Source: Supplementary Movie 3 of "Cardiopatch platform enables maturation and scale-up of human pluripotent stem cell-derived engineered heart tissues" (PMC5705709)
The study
The authors grow heart muscle cells from human induced pluripotent stem cells (hiPSC-CMs, line DU11) in a fibrin-based hydrogel held in a 7 x 7 mm frame, culture these "cardiopatches" floating on a rocker, and test their structure, contraction and electrical behaviour.

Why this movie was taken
It is part of the basic electrical testing of the tissue. A 3-week-old cardiopatch is loaded with the voltage-sensitive dye di-4-ANEPPS and stimulated at one point by a platinum electrode; the movie description puts it at the bottom-left corner. Blebbistatin is added to stop contraction. Control-size patches are recorded from underneath with a 504-channel photodiode array (1.2 kHz, about 1 mm effective resolution). Colour shows the membrane voltage signal; the scale is not given for this movie, but for another movie in the paper blue is rest and red is peak. Single panel. The printed clock runs from 0.000 to 0.848 s, about 4 ms per frame. A 4 mm scale bar is mentioned but not visible in the frames checked. Seeding density and pacing rate are not stated.

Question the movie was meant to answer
How does electrical activity behave across the patch, in space and time, after stimulation at one corner?

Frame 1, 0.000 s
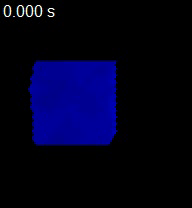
The cardiopatch is a sheet of hiPSC-derived cardiomyocytes that have spent three weeks in fibrin, long enough in comparable engineered tissues for the cells to spread, align and join through gap junctions. In heart muscle generally, inward-rectifier K+ current helps hold the resting membrane negative. Once a stimulus brings cells to threshold, Na+ channels open and drive the upstroke, L-type Ca2+ current sustains the plateau, and delayed-rectifier K+ currents repolarise the cell. Current passing through connexin channels brings neighbours to threshold in turn, so one paced corner should be able to recruit the whole sheet if coupling is continuous. Di-4-ANEPPS, sitting in the membranes, reports this voltage change. Blebbistatin blocks myosin, so excitation continues without the contraction that would distort the signal. The test is whether activation spreads without gaps, and whether recovery follows in an orderly way.

At this moment the patch is electrically at rest: the dye signal is at the low end throughout, with no depolarised focus at the paced corner or anywhere else. The faint patchiness is probably baseline noise rather than regional excitation. Because such optical signals are relative, this uniformity shows that no region is firing, but not that every cell shares the same resting potential in millivolts.

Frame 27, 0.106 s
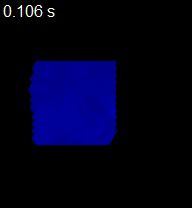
The patch stays at rest for these 106 ms. The dye signal remains at its low end throughout, and the slight unevenness, including along the edge away from the pacing site, comes and goes without spreading, so it is probably noise. A cardiac upstroke takes only milliseconds and, in coupled sheets, recruits neighbouring cells, so a captured beat should already have been obvious. Most likely the pacing pulse has not yet been delivered, since the movie does not mark it.

The quiet is informative because hiPSC-derived cardiomyocytes often beat spontaneously. Weak inward-rectifier K+ current is often blamed, but other engineered heart tissues had atrial-like inward-rectifier current and rested near -75 mV, yet still beat at just under 60 per minute [PMC5918194], so a well-polarised sheet can be automatic too. Here no spontaneous focus fires and no steady upward drift of voltage is visible, though 0.1 s is too short to rule out automaticity. The next wave will therefore start from a tissue that looks uniformly repolarised.

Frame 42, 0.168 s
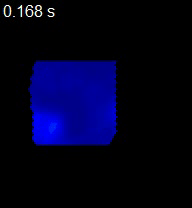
The paced corner has begun to fire. Cells there stayed at rest through 0.164 s, and at 0.168 s di-4-ANEPPS reports depolarisation across roughly a third of the patch's width and height. A rise of under 1% at 0.152–0.156 s vanished by 0.160 s, so it does not count as firing. The site and abruptness fit capture by the electrode and support the earlier guess that the pulse had not yet arrived. The strongest signal lies about 1.5 mm in from both edges, so the electrode probably captured cells slightly inside the corner.

The signal is still low on its scale, so these cells are probably early in the upstroke, as Na+ channels begin to open. Starting a wave requires enough cells to fire together that their current outweighs what resting neighbours drain through gap junctions. The active area looks too large for direct stimulation alone, so cell-to-cell spread has probably begun, though the roughly 1 mm resolution blurs its edge.

Most of the sheet remains at rest. The opposite edge is slightly raised, but it flickered before the stimulus, so I would not call it a second focus.

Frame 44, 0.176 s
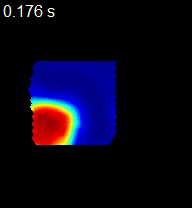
The paced cells complete their upstroke and the excitation becomes a travelling wave. Around the stimulation site, the dye signal climbs from barely above rest to near its maximum in about 8 ms, so the weak signal at 0.168 s was indeed early depolarisation. Na+ current probably drives this climb. The true upstroke may be faster, because each detector averages over a millimetre that the wave takes several milliseconds to cross.

Cells beyond the initial region are now recruited in turn, along both adjoining edges and diagonally inward, behind one unbroken, rounded front. This supports spread through gap junctions rather than direct stimulation. In the last 4 ms the front moved roughly 0.9–1.0 mm in nearly every direction, or about 23 cm/s if the displayed patch spans 7 mm, only a rough estimate from one step. The dim fringe ahead may be current leaking into cells still below threshold, or optical blur. The far edge has faded without firing, which supports noise there.

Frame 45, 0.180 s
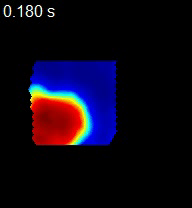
The wave keeps recruiting resting cardiomyocytes, and in 4 ms the excited share of the patch grows from about a fifth to just over a third. Cells that were at rest just ahead of the front now read near maximum, while those behind it stay depolarised. Na+ current in each newly fired cell probably feeds the next through gap junctions, while Ca2+ current begins to sustain the plateau behind. The front stays continuous, with no unexcited islands at this resolution.

Its advance is uneven. It covers about 1 mm through the interior away from the paced side, but nearer 0.6–0.8 mm along the bottom edge and toward the top, or roughly 15–25 cm/s with the same 7 mm assumption. The nearly even spread of the previous step has therefore become directional. Cells at the bottom edge lag, while a small bulge leads along the left edge. Local differences in cell alignment, density or coupling could do this, but the bulge is about one detector wide and may be an edge artefact.

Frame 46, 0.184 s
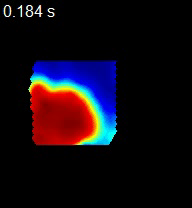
The wave now holds about half of the patch. Newly fired cells reach near maximum while the paced corner stays depolarised, consistent with a plateau, so every cell behind the front is probably refractory and the wave can only move outward. The uneven advance persists: about 1.1 mm in 4 ms across the interior away from the paced side, but 0.6–0.8 mm toward the top, or roughly 15–27 cm/s on the same 7 mm assumption, while the bottom rim still lags slightly. The left-edge bulge has moved forward and its cells have fired fully, so a genuine local lead now looks likelier than an artefact.

Cells in the adjacent bottom corner have left rest but are only partly depolarised, up to about 2 mm ahead of the full upstroke. That is probably too far for passive current alone. They may be starting their upstroke, perhaps helped by a free edge with fewer resting neighbours to charge, but sparse edge detectors could smear the signal. Whether the corner fires early will help tell.

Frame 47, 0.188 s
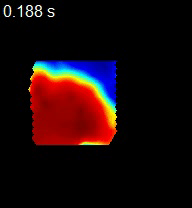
The wave has now recruited roughly three-quarters of the cardiomyocytes, and the adjacent bottom corner settles the last question. Its cells rose from partial depolarisation to near maximum in 4 ms, so they were probably already in their upstroke at 0.184 s. That fits a free edge with fewer resting neighbours to load it, though smearing by edge detectors may have added to the early signal. Only a sliver of bottom edge still lags, narrower than one detector, so probably an edge effect rather than a conduction gap.

The front moved about 1 mm toward the top as well as across the interior, roughly 23–28 cm/s on the 7 mm assumption. The slower upward spread noted earlier was therefore not fixed, which weakens alignment as its sole cause. A broader, less curved front has less resting tissue to charge per firing cell, which may help.

Cells behind the front stay depolarised, and only those toward the opposite corner remain at rest.

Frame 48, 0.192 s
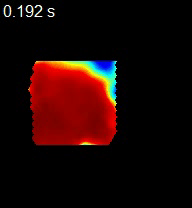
The wave is in its last few milliseconds of recruitment: roughly nine-tenths of the cardiomyocytes are now depolarised, and resting cells persist mainly in a pocket near the corner opposite the electrode. Cells along most of the top edge fired in these 4 ms, and the front again advanced about 1 mm upward and diagonally, near 25 cm/s on the 7 mm assumption. The lagging sliver at the bottom edge has shrunk further, which argues against conduction block there.

The far side edge near that corner has left rest slightly ahead of the full upstroke, while a small spot below it and the pocket inside it stay low. This resembles the partial signal seen earlier in the adjacent bottom corner, so lightly loaded edge cells may be starting to fire, but this edge also flickered before pacing and its detectors may smear the signal.

The first-fired cells have stayed depolarised for over 16 ms. The excited zone therefore nearly spans the patch, so cells should share their plateau, which in beating tissue would favour near-synchronous contraction.

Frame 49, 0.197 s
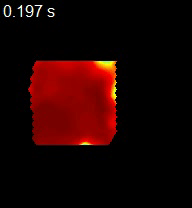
The wave has essentially captured the whole patch, and it is running out of resting cardiomyocytes to excite. The pocket by the opposite corner rose from near rest to well over half of the signal range in about 4 ms, so its cells are in their upstroke, and the far-edge spot below it has also climbed. These were late cells, not blocked ones. The wave crossed the roughly 7 mm from its earliest site, slightly inside the paced corner, to the opposite corner in about 26 ms, or about 27 cm/s on the 7 mm assumption, in line with the step-by-step estimates.

The bottom-edge sliver has narrowed but its centre stays intermediate while its neighbours hold near maximum. A slow local upstroke seems less likely than weak or sparse signal at the tissue margin.

The paced cells show no repolarisation after some 25 ms, presumably because Ca2+ current sustains their plateau. With refractory tissue behind and free edges ahead, the wave should end here rather than re-enter.

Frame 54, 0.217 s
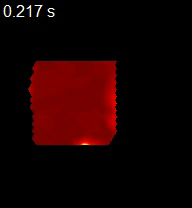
The patch has finished activating, and all its cells now share the plateau. The last pocket, at the corner opposite the electrode, completed its upstroke by 0.201 s, so activation took about 26 ms between the half-rise of the first and last cells, or just over 30 ms from the first visible signal. No region has dropped back toward rest since, and no new front has appeared, as expected if the whole sheet is refractory.

Cells in the later-activated upper region crept from high to near maximum over the next 16 ms, while the zone of highest signal, first near the paced corner, came to include the centre and far side. This probably reflects a slower final rise after the Na+ upstroke, with L-type Ca2+ current carrying cells to their peak in activation order, though the differences are small.

The bottom-edge sliver is narrower but still intermediate, and the far side edge stays slightly below maximum. Both outlast any plausible upstroke, which favours weak margin signal over delayed firing.

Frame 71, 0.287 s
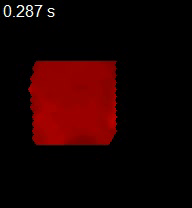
The cardiomyocytes hold their plateau and begin a very slow slide from peak, still far from repolarised. Over these 70 ms the interior signal slips only slightly below maximum. The decline shows first in the lower part of the patch, nearest the electrode, and reaches the upper region by about 0.274–0.287 s, roughly repeating the activation order. The earliest-fired cells have been depolarised for over 100 ms, against an upstroke of about 8 ms. Inward L-type Ca2+ current is probably still nearly balancing outward K+ current, with Ca2+ channel inactivation and growing delayed-rectifier current starting to tip the balance. The gradient is small, so its order is tentative.

The bottom-edge sliver climbs to maximum by about 0.254 s, and most of the far side edge follows. This corrects my earlier reading: a fixed weak signal would not catch up. Slowly peaking margin cells are possible, but drift or noise in poorly filled edge detectors seems likelier, since neighbouring cells fired normally.

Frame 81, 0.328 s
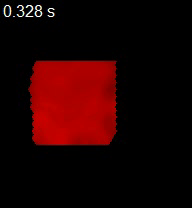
The cardiomyocytes are still in their plateau, sliding slowly from peak across the whole sheet, with no region breaking into rapid repolarisation. The di-4-ANEPPS signal slips only a few percent more in 41 ms, perhaps slightly faster than before. Cells around the earliest-firing site, depolarised for about 155 ms, have declined most, together with a patch of bottom edge beside them. The upper region trails this early-fired region by roughly 20 ms, close to the 19 ms by which it was activated later, which strengthens the tentative view that recovery is following activation order. The outermost paced corner, however, has slipped no further than the upper region.

Outward delayed-rectifier K+ current is probably gaining on inactivating L-type Ca2+ current, each cell on a clock started by its own upstroke. Because few channels conduct on balance during a plateau, membrane resistance is high in heart cells generally, so gap junctions can smooth intrinsic differences, which fits the shallow gradient.

Patches along the far side edge and the bottom-edge sliver stay closer to peak. The side patches shift within milliseconds, which favours detector noise over locally prolonged action potentials; the steadier sliver remains unresolved.

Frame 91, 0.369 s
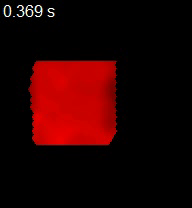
The cardiomyocytes remain in their plateau, drifting a few percent further from peak, and still no region has begun rapid repolarisation. Cells near the electrode, now depolarised for about 200 ms, have again declined most. The upper region reads about where this early-fired region stood some 20 ms ago, so the lag still matches the activation delay between them. This strengthens the idea that each cell recovers on a clock set by its own upstroke, with K+ current probably outweighing the remaining Ca2+ current only slightly.

The bottom-edge sliver has now joined the slide, lagging only a little. The far side edge stays near peak, and its spots recur in the same places, often merging into a band, so rapid noise alone, which I favoured earlier, no longer explains them. Late activation fits poorly, because the last-fired corner above has declined. Locally longer action potentials are possible, but slow baseline drift in weak edge signals seems likelier, since coupling should smooth such a sharp difference.

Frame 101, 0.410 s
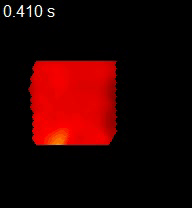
The cardiomyocytes near the paced corner begin to leave the plateau, the first clear regional step toward repolarisation. A spot on the bottom edge, about 2 mm in from that corner, starts to drop by 0.389 s and by 0.410 s spans roughly 2 by 1.4 mm, its centre perhaps a quarter below peak. These cells have been depolarised for about 240 ms. Probably L-type Ca2+ current has inactivated enough for delayed-rectifier K+ current to dominate.

Elsewhere the plateau slides only a few percent, and the upper region still trails the early-fired region by about 20 ms, so recovery there broadly follows activation. The lead spot does not fit that order. Its cells fired about 3 ms after the first ones, yet leave the plateau ahead of them, so their action potentials are probably shorter. The spot grows smoothly, which argues against noise, though edge detectors could exaggerate it. Still-depolarised neighbours should supply current through gap junctions and restrain its fall. The far side edge stays closest to peak, still unexplained.

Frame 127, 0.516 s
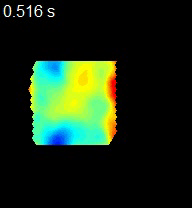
The cardiomyocytes now repolarise across the whole sheet, and the decline steepens after about 0.46 s. Most of the interior falls from plateau to about half of the signal range, probably because rapid delayed-rectifier K+ current grows as Ca2+ channels close. The bottom-edge spot leads and is near rest, about 340 ms after activation. Unlike the 8 ms upstroke, recovery takes over 100 ms, with smooth gradients, as expected when coupled cells recover gradually.

A second early region emerges by 0.426 s near the top edge, on the paced side, and reaches intermediate levels some 40–50 ms before the centre. Because it fired later than the centre, its action potentials are probably shorter, so my view that recovery mainly follows activation order was too simple. Local differences in channels, maturity or coupling could explain this.

The far side edge only now begins to fall. Longer action potentials remain possible, but the opposite edge's tip also lags, so edge-detector drift or residual motion could contribute.

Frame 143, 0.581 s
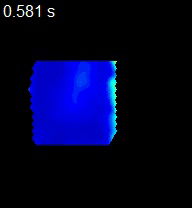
The cardiomyocytes complete most of their repolarisation, with the interior falling from about half of the signal range to near rest in 65 ms. Inward-rectifier K+ current probably now joins delayed-rectifier current in this last phase, although it is often weak in hiPSC-derived cells. The two early regions, near the bottom and top edges, widen and merge along the paced side by about 0.561 s. A ridge from the upper middle to the centre recovers last, roughly 40 ms later.

Central cells fired before those in the early top region, so recovery does not simply retrace activation. Their action potentials last roughly 390 ms, against about 350 ms at the top, by eye. The gradients stay smooth and no new beat starts from the ridge, probably because neighbours are still regaining Na+ channel availability.

The far side edge falls steeply too, but remains about a third up the scale. Its cells therefore do repolarise; longer action potentials now look more plausible, though a baseline offset could still exaggerate the lag.

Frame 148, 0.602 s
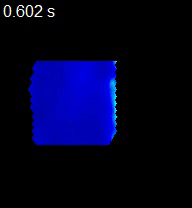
The interior cardiomyocytes finish repolarising, and their fall slows as they approach rest. The late ridge shrinks in place to a small spot in the upper middle by 0.586 s and merges into its surroundings by 0.590 s, leaving only a trace of elevation. Central and upper-middle cells thus return near rest about 400 ms after firing. As voltage nears the K+ equilibrium potential, the drive for outward K+ current shrinks, which probably explains the slowing. Gap-junction current into already recovered neighbours should also help pull the ridge down. It fades without launching a new beat, so this recovery gradient triggers no re-excitation here.

The far side edge keeps falling and its raised strip narrows, but it still reads about a quarter to a third up the scale. A fixed offset alone cannot explain that decline. Longer action potentials may contribute, yet so sharp a difference is hard to sustain in coupled cells. The opposite edge's tip has also settled, so slow edge-detector error remains possible.

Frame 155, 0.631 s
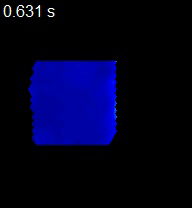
The cardiomyocytes settle back to rest, and the far side edge finally joins them. Its di-4-ANEPPS signal falls from about a third of the scale to close to rest, mostly by 0.614 s, leaving small lower spots that flicker near baseline. If that edge fired at about 0.19 s, its action potentials lasted roughly 420–430 ms, only modestly longer than the 400 ms or so at the centre. Because the edge returns to baseline soon after its neighbours, a slow drift unrelated to the beat, which I favoured earlier, now looks less likely. Late repolarisation at a lightly coupled margin is plausible, though the strip is narrower than one detector and its size may be exaggerated.

The interior sinks only slightly further and the upper-middle trace fades, as expected when net outward K+ current dwindles near resting voltage. Na+ channels are probably recovering from inactivation, restoring excitability. No cell group fires again, so the late edge launches no extra beat.

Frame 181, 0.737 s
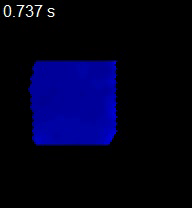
The cardiomyocytes are in diastole, resting between beats. The far side edge loses its last raised spots by 0.647 s, completing its late repolarisation, and the interior sinks by a barely visible amount until about 0.68 s. After that the di-4-ANEPPS signal stays near its low end, so the patch has returned to roughly the uniform state it held before pacing. The lower part rises by about half a percent of the range by 0.737 s, too little to read as a diastolic climb. Resting K+ conductance probably now nearly balances the small inward leak and pacemaker currents.

The far edge stays faintly above the interior, with fluctuations resembling those before the stimulus. A small edge artefact therefore probably added to its apparent lag, although its fall with the beat still supports genuine late recovery.

Most of the interior has been near rest for over 130 ms, long enough that Na+ channels have probably recovered. Yet no region fires. Nor has a second paced beat appeared about 570 ms after the first, so any regular captured pacing must be slower than roughly 1.75 Hz.

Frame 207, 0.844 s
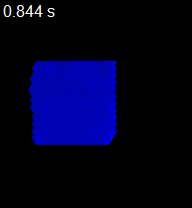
The cardiomyocytes stay in diastole, but their di-4-ANEPPS signal creeps up by about 2% of its range, first in the lower part of the patch away from the electrode and by 0.827 s across nearly all of it. This could be slow pacemaker depolarisation, with residual inward current slightly exceeding K+ conductance. The order of rise gives little help, because the regions differ by only tens of milliseconds and do not clearly follow recovery order. The level now stands above the one before the stimulus, which was flat. In regular pacing, late diastole should have ended at least this high, so baseline drift, or a rate that had not settled, is at least as likely. Steady dye bleaching fits less well, since it should also have tilted that earlier baseline. One cycle cannot separate these.

No cell group reaches threshold, and the far side edge remains only faintly raised. About 680 ms without a second beat puts any regular captured pacing below roughly 1.5 Hz.

Over the record, one corner stimulus therefore recruits the whole sheet without visible block at about 1 mm resolution. Recovery is smoother and slower, shaped by both activation order and local action potential duration, and no re-entry follows.

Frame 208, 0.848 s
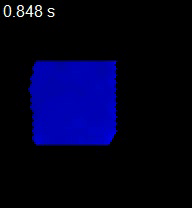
The cardiomyocytes remain in diastole as the record ends. Over these 4 ms the di-4-ANEPPS signal changes no more than its usual flicker: slight lifts in the lower interior and along the bottom edge, near the paced side, are too small and brief to count as a new depolarisation. A captured beat would probably have shown itself by a clear local rise, as the paced corner did between 0.164 and 0.168 s. The slow upward creep noted earlier therefore stays unresolved between pacemaker current and baseline drift.

The patch ends close to the resting state in which it began, probably with Na+ channels again available, although without a second stimulus the movie does not test that directly. For the same reason, orderly conduction and the lack of re-entry are shown here for one beat from rest. Faster pacing or a premature stimulus would be needed to learn whether the uneven recovery could cause block.

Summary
The cardiopatch behaves as one electrically coupled sheet. Its cardiomyocytes rest through 0.164 s. Those near the paced corner, strongest about 1.5 mm inside its edges, are depolarising at 0.168 s and near peak by 0.176 s. Na+ current probably drives this upstroke, and gap-junction current probably brings each resting neighbour to threshold. A continuous front crosses half the patch by 0.184 s and reaches the opposite corner by 0.201 s; first and last cells reach half-rise about 26 ms apart. All cells then share a plateau, presumably held by L-type Ca2+ current against growing K+ current. In its slow early decline, the upper region trails the early-fired region by about 20 ms, matching the activation delay.

Rapid repolarisation starts on the bottom edge near the paced corner (0.389–0.410 s), then at a second region near the top edge. It spreads through the sheet after about 0.46 s. A central to upper-middle ridge is near rest by 0.590 s; the far side edge follows by about 0.647 s. The patch stays quiescent to 0.848 s, with only a slight, unexplained rise in signal.

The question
One corner stimulus produces a single wave that excites essentially the whole patch, with no visible block or re-entry. The 0.168–0.201 s frames show this clearly. Its speed is roughly 24 cm/s (local steps about 15–30), if the displayed patch spans 7 mm, close to the 24.8 cm/s in the movie description. The shared plateau (0.217–0.369 s) and gradual recovery (0.410–0.647 s) are also clear: action potentials last roughly 340–415 ms to 80% recovery.

The movie answers the question clearly for one beat at about 1 mm resolution, but only partly for electrical behaviour in general. It shows no second beat, cannot resolve cell-scale gaps, and gives relative voltage. Gap junctions and ionic currents are inferred, since neither was blocked.

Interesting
1. Rapid recovery does not retrace activation. The top region fired after the centre but recovered earlier (about 340 against 390 ms), and an equally brief spot sits on the bottom edge. Across the interior, duration is unrelated to activation time. Pig ventricle, which also has long plateaus, likewise shows only weak coupling between the two [PMC3792354]. Local ion-channel expression, maturity or coupling may differ. I am fairly confident for the interior. The far edge lasted longest (about 415 ms), but I trust it less: a control-size patch in another movie of the study has no late edge, and edge spots that grow and fade during the plateau on successive beats of a larger patch suggest residual motion or detector artefact. Test: pace from other corners, map action potential duration, then stain those regions.

2. The front was uneven at 0.184 s: a bulge led along the left edge, and the adjacent bottom corner depolarised early. The other control-size patch shows a smooth front, so this is not a general property of free edges. Alignment, density or local electrical load could explain it. Confidence is moderate for the bulge, low for the corner. Test: map at higher resolution and compare with actin and connexin-43 staining.

3. The diastolic signal crept up about 2% by 0.827 s, to above its flat level before the stimulus. This may be pacemaker depolarisation, but confidence is low: drift fits at least as well, and in the other control-size recording a similar rise levels off without a beat. Test: record unpaced patches longer, with ratiometric dye and ivabradine, which blocks pacemaker current but also the rapid delayed rectifier [PMC8138577], so action potential duration must be checked too.

